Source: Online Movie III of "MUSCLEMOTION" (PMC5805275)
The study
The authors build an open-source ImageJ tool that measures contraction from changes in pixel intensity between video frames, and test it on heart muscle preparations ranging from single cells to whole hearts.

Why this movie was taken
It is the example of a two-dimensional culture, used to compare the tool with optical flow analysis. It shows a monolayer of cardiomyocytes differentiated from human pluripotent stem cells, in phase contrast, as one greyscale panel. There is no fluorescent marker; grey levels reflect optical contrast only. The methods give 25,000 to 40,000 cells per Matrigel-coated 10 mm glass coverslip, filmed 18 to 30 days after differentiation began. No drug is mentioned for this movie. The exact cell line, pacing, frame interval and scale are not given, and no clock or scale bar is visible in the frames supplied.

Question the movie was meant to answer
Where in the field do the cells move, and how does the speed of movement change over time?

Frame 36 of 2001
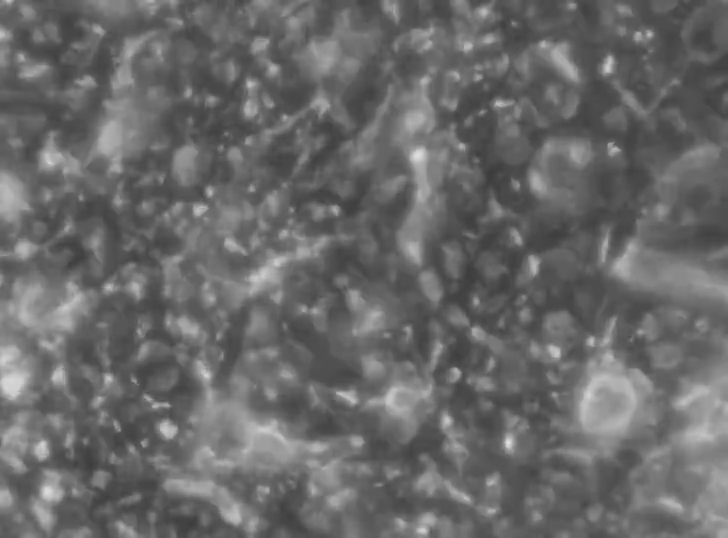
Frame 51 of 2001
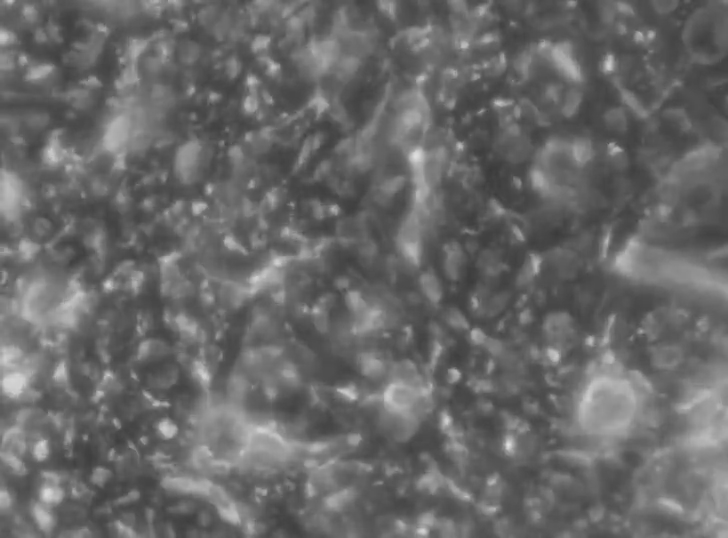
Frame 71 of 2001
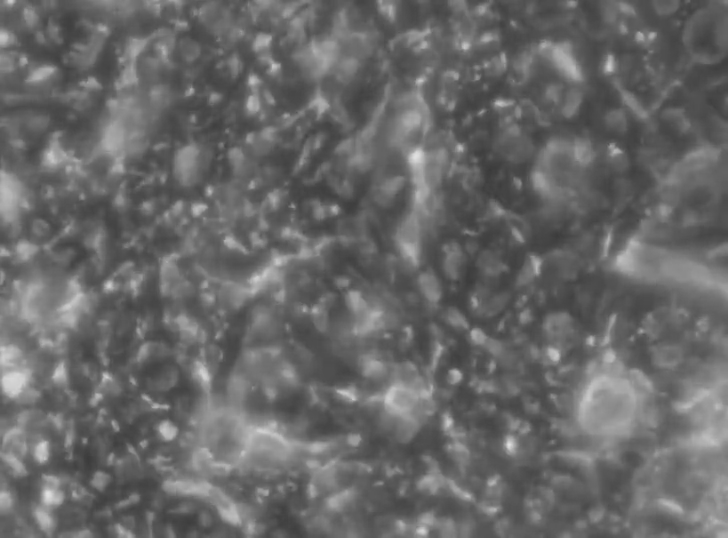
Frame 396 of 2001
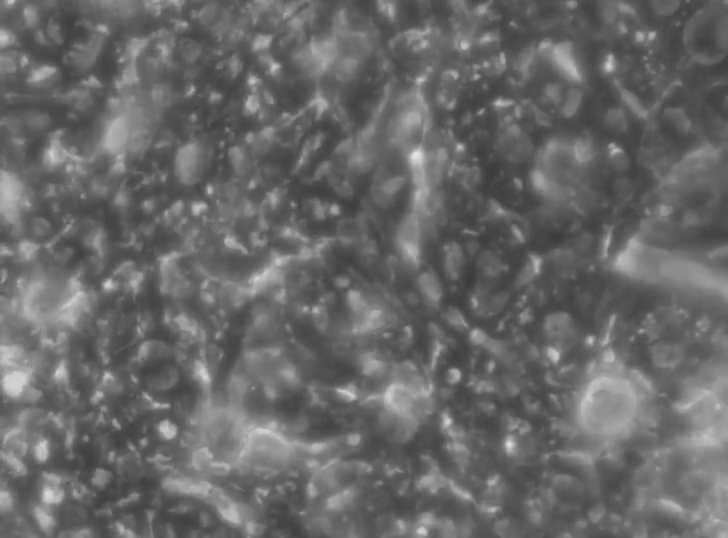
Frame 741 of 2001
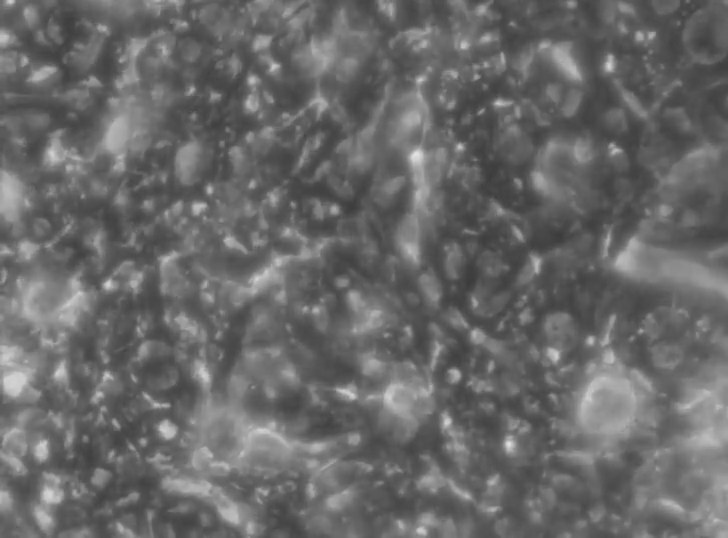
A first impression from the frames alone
Tissue passes its resting position in relaxation, which suggests staggered tension rather than a rebound. In the frames the elongated body is held toward the field edge at peak contraction (about 377-385), crosses rest, and lies inward of it at about 393-397. In a mapped beat, over half of the patches that move clearly in both phases were displaced in opposing directions. The notes leave elastic rebound open. It is established that motion at cell scale in liquid is strongly overdamped, so inertia should not carry tissue past rest. Inference: some neighbouring tissue is still pulling inward after the edgeward pull has stopped, or viscoelastic creep during systole has temporarily moved the balance point. Similar multiphasic motion on rigid supports is already reported and attributed to differences in force and adhesion [PMC9299844], so the phenomenon is not new. The open points are which neighbour pulls late and how common this is in one sheet.

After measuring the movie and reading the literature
Heart cells tug late as the sheet relaxes
In one beating sheet of human heart cells, over a third of the tissue swings to the other side of its resting position as each beat ends, and beside the clearest example a small patch shortens most only when the rest of the sheet is letting go.

Active force is not shown here: calcium, traction and a myosin inhibitor cannot be tested on this movie. A test of whether the favoured mechanism is general was run and came out weak.

When this sheet relaxes, much of it does not simply return to rest. I mapped displacement in every available frame and aligned 28 beats. The elongated body near the left edge is held about 3.6 px toward the edge at peak contraction and lies about 1.4 px inward 13 to 14 frames later. Template matching gives the same reversal in 28 of 28 beats. So the observation is real, with corrections: the body loops around rest; its oval neighbour reverses vertically, not horizontally; and a third to a half, not over half, of patches oppose their peak displacement.

For the body, staggered tension is well supported. Two tracked features flanking an arc of tissue just inward of it are no closer than at rest in systole, yet 4.0% closer at phase 30, in 28 of 28 beats, and they close from opposite sides. Flow gives the arc an area change of -4.5% at phase 15 and -13.4% at phase 30 while the body is stretched. Recoil of stretched tissue should stop at rest length. In a simple chain model, unequal viscosity almost never makes a patch shorten further during relaxation, and pure delay never does; unequal duration does.

Across the sheet the case is weaker. Of 14 overshoot clusters, only 9 show opposing motion mainly ahead and 8 show more shortening ahead than stretch behind; the mirror pattern, late stretching, is two thirds as common as late shortening. Most late-shortening patches were stretched before. Local strain shows spread in onset as well as offset, weakly correlated, so unequal duration and delay are not separated. No model setting reached the observed overshoot share. The arc was chosen after inspection, and a second arc does not deepen.

Overshoot repeats in the one other monolayer measured (12.7%) and is rare in one single cell (2.7%) and one organoid (0.1%).

The source paper plots only unsigned, field-averaged curves for this field and says its tool lacks vector direction. Multiphasic motion on rigid substrates, attributed to unequal force and adhesion, is published (PMC9299844). What is left as new is a signed, every-beat example with one located late-shortening patch: a new case of a known kind.

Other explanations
Passive viscoelastic creep or unequal passive recovery: about 15% for the body's region, about 30% as the main cause sheet-wide. For: the 77% recoil-compatible shortening; one spatial pattern explains 97% of late variance, decay 5.9 frames. Against: the tracked gap starts at or above rest and goes below it in 28 of 28 beats; no long-wavelength shift (120 px at peak, 134 at phase 33, 108 at phase 41); the passive model almost never deepens late.
Delay or travelling wave rather than unequal duration: about 10% as sole cause, and not fully separated. By displacement, onset is tight (-6 to 0 frames) and offset spread (30-44), r = -0.08. But by local strain, onset (-4 to 9) and offset (23-40) are both spread and correlate weakly (r = 0.33), so delay probably contributes. Late deepening argues against delay alone.
Inertia or ringing: <1%; overdamped scale (established) and almost no second crossing.
Artefact: about 1% for the body (two methods, 28 of 28 beats, quiet baseline). Out-of-plane motion could bias strain in thick tissue.

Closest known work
PMC9299844 (opened), nearest: hiPSC cardiomyocyte monolayers on glass or plastic show multi-peaked motion (about 38% of grid squares on glass at day 7), nearly lost on hydrogel or after detachment, absent in single cells; attributed to unequal cell force and differential adhesion, with a model. Same: phenomenon, rigid substrate, single-cell contrast, general cause. What is left as new: signed motion past rest, and one located patch that shortens below rest during sheet relaxation in every beat; their measure is unsigned and their model places the interaction in the high-calcium phase.
PMC7511828 (opened): motion vectors in hiPSC cardiomyocyte sheets; relaxation order differs from excitation order and a central region may be passively stretched. Differs: velocities at sheet scale, no displacement past rest in the passages read.
PMC13574337 (opened): sarcomere tug-of-war and over-extension, mostly at the end of contraction. Differs: sarcomere scale, largely stochastic between beats; here the pattern repeats.
PMC9409501 (search result only): clinical post-systolic shortening, same kinematic idea in whole ventricles.

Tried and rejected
Right-edge wedge as the elongated body: no overshoot. 'Weak but long' pullers acting at both ends of the beat: early opposite swing in 12% of overshooting against 28% of other patches, so not general. Onset delay from displacement: overshoot against onset r = -0.02, against offset r = 0.24; both weak. Peak-to-late strain correlation r = 0.27. Two-sided closing as a general signature: only 9 of 14 clusters. Unequal duration as a complete account: the model falls short of the observed overshoot share.

